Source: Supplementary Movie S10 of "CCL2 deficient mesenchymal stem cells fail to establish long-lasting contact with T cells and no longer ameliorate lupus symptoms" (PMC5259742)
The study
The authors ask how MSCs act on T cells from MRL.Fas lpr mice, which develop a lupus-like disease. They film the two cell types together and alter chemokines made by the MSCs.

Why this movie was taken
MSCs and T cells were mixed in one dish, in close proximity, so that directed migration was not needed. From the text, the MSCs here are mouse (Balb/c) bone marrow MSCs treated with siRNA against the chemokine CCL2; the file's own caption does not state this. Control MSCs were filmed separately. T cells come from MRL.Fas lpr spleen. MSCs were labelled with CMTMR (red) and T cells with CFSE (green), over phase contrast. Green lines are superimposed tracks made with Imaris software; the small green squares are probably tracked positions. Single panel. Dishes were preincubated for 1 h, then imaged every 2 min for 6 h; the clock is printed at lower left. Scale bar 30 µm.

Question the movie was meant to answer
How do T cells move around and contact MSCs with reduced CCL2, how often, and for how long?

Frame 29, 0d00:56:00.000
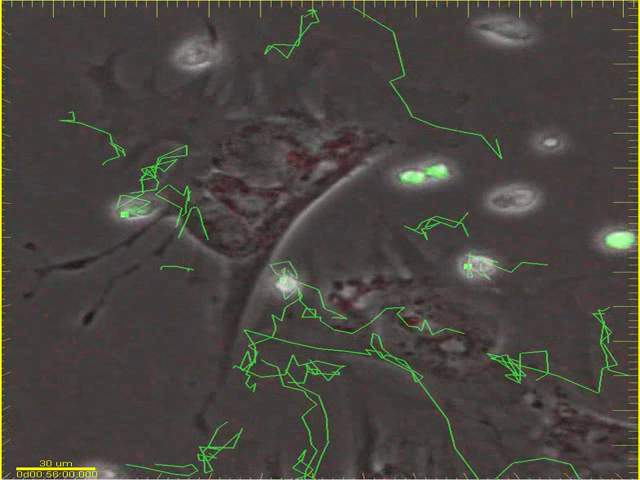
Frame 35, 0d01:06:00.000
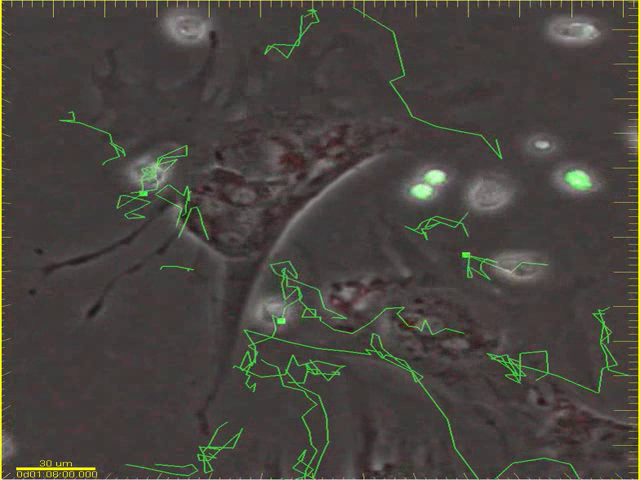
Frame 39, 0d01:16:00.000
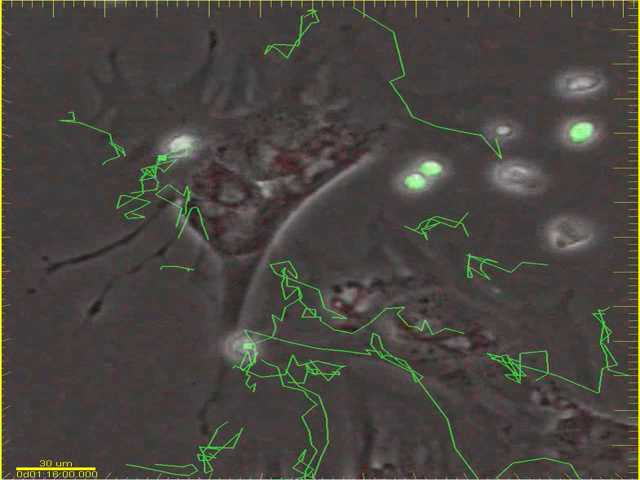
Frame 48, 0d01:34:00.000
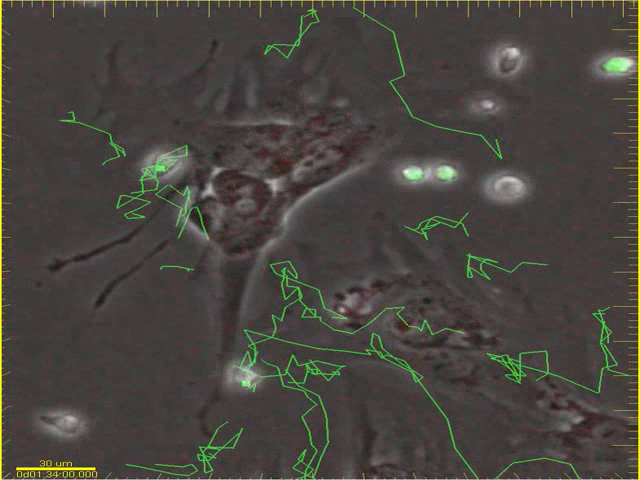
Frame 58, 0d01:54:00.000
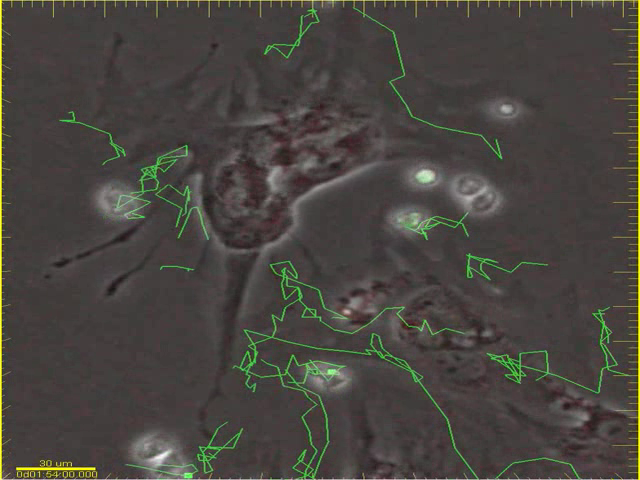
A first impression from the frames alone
Different lymphoid cells repeatedly use the same two small contact sites while much of the same MSC perimeter is rarely visited. The central MSC's flank or side-process base hosts visits at about 0:48-1:48, 2:30-2:40, 3:00-3:14, 3:38-3:50 and from 4:16 onward. The gap site is occupied from about 1:16, again near 3:34-3:46 and again around 5:12-5:36. The drawn tracks pile up at these two places, while the MSC's opposite edge stays nearly empty even with cells close by. One cell also left the gap site along the path taken by its earlier occupant. This suggests local adhesive or topographic niches, or trails left on the substrate, so contact may depend on where a cell lands on an MSC more than on a diffuse cue such as CCL2. Repeat visits by the same cell and selective tracking could exaggerate the pattern.

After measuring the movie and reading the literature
Returning T cells explain much of the hotspots
Two spots beside one stem cell look like favourite docking sites for many T cells, but three of the five visits at one spot are the same cell coming back, and the few cells filmed cannot show that any spot is special.

The claim needs three tests: that different cells share a site, that the site beats a no-niche null, and that other MSCs show the same. The first came out largely against it. The second is mixed. The third could not be run, because detections on other MSCs include MSC texture; adhesion stains do not exist.

Identity. The flank has five visits, but three of them (2:30, 3:00, 3:38) are one cell that backs off, stays in view and returns. About three cells made all five; the last is uncertain after a collision. At the gap, the wide movie S9 shows the same field beyond the edge of S10 (match 0.77). One cell left down an MSC edge, lingered on the cluster and came back up the same edge. It was following its own path. Other cells also used the gap.

Occupancy. Automated occupancy is 0.39 at the flank and 0.25 at the gap, against an open-ground median of 0.06 and 99th percentile of 0.35. By hand the flank is occupied in 118 of 181 frames, and in half of the first 126. Simulated walkers with no special site often produce five visits by three or fewer cells (38-86% of runs). But at the published contact speed they rarely reach the flank's occupancy: 0.39 in 7-37% of runs, 0.65 in 0-1%. Slower, turning walkers do so more often (88% and 38%). The model geometry and turning are assumed, the hand zone is wider than the model disc, and rim speed was not measured. This speaks against my reading and lowers it to about 75%.

Empty side. East and south-east were occupied in 41 and 44 frames, similar to the west's 46 and below the south-west's 64. The north was nearly empty, but cells were within 12-30 µm of it in at most seven frames per sector.

Display. In S9, none of the 21.8 open-ground detections per frame lies on a drawn track, so the lines exaggerate clustering at MSCs. Pile-ups also appear in S7/S8, described as controls, and in Fig. S4; only two independent fields were opened.

The source paper prints this field in Fig. 6a and reports oscillation on MSCs and random first contacts, without a perimeter map. Fig. 8 shows that VLA4 affects contact duration, not where contacts fall. Nearest elsewhere is PMC8100528: T cells oscillating and re-attaching on astrocytes.

Seen: same-cell returns and one out-and-back edge path. Untested: adhesion, topography, trails. A sticky flank on this single MSC remains possible (about 15%).

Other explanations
1. Local adhesive patch at the flank: about 15%. For: about three cells used it; occupancy above the open-ground 99th percentile and above most no-niche runs at 2.5 µm/min. Against: three visits are one cell; the flank reshapes strongly at 64-105; slower walkers reproduce it. No stain exists.
2. Edge guidance or topography: probably contributes; 1 cell seen going out and back along an MSC margin.
3. Trail left by an earlier cell: about 3%; the claimed follower is the earlier occupant.
4. Display selection: exaggerates the pattern (0 of 21.8 open-ground detections per frame on a track), but unselected detections still show raised flank occupancy.
5. Rounded, nearly still last cell: inflates flank time after ~130; even before 127 the hand occupancy is 0.50, so it is not the whole. Death is inferred from shape.

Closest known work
PMC5259742 (opened): same cells; oscillation and slowing reported; no perimeter map. PMC8100528 (opened): T cells on human astrocytes; 'dancing' cells oscillate about a focal contact, detach and re-attach at a different anchor. Same: local oscillation and re-attachment by one cell on an adherent cell. Differs: CD8 cells, astrocytes/neurons, re-attachment elsewhere and not a return to the same place after leaving. PMC7937648 (opened): activated T cells adhere to MSCs, ICAM-1/CD43 involved; no hot-spot map in the passages read. PMC2933709 (not opened, abstract only): lymphocytes thought to move along reticular fibres. Left as new: only the detail that one T cell came back three times to one MSC flank and one went out and back along an MSC edge.

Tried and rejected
Automated identities were rejected (918 fragmented tracks); identities were judged by eye on nearly consecutive frames. Isotropic alignment of S10 in S9 failed (0.34); the anisotropic fit worked and shows S10 is stretched in width, which was corrected for the perimeter map. The first simulation comparison looked more favourable than the matched test; the latter is reported. 'Excluding static cells' gave identical results and is not informative. No identical neighbouring frames; larger changes at 70-73 were not followed up. Not run: occupancy at other MSCs' rims, because detections there include MSC texture; measured rim speed.

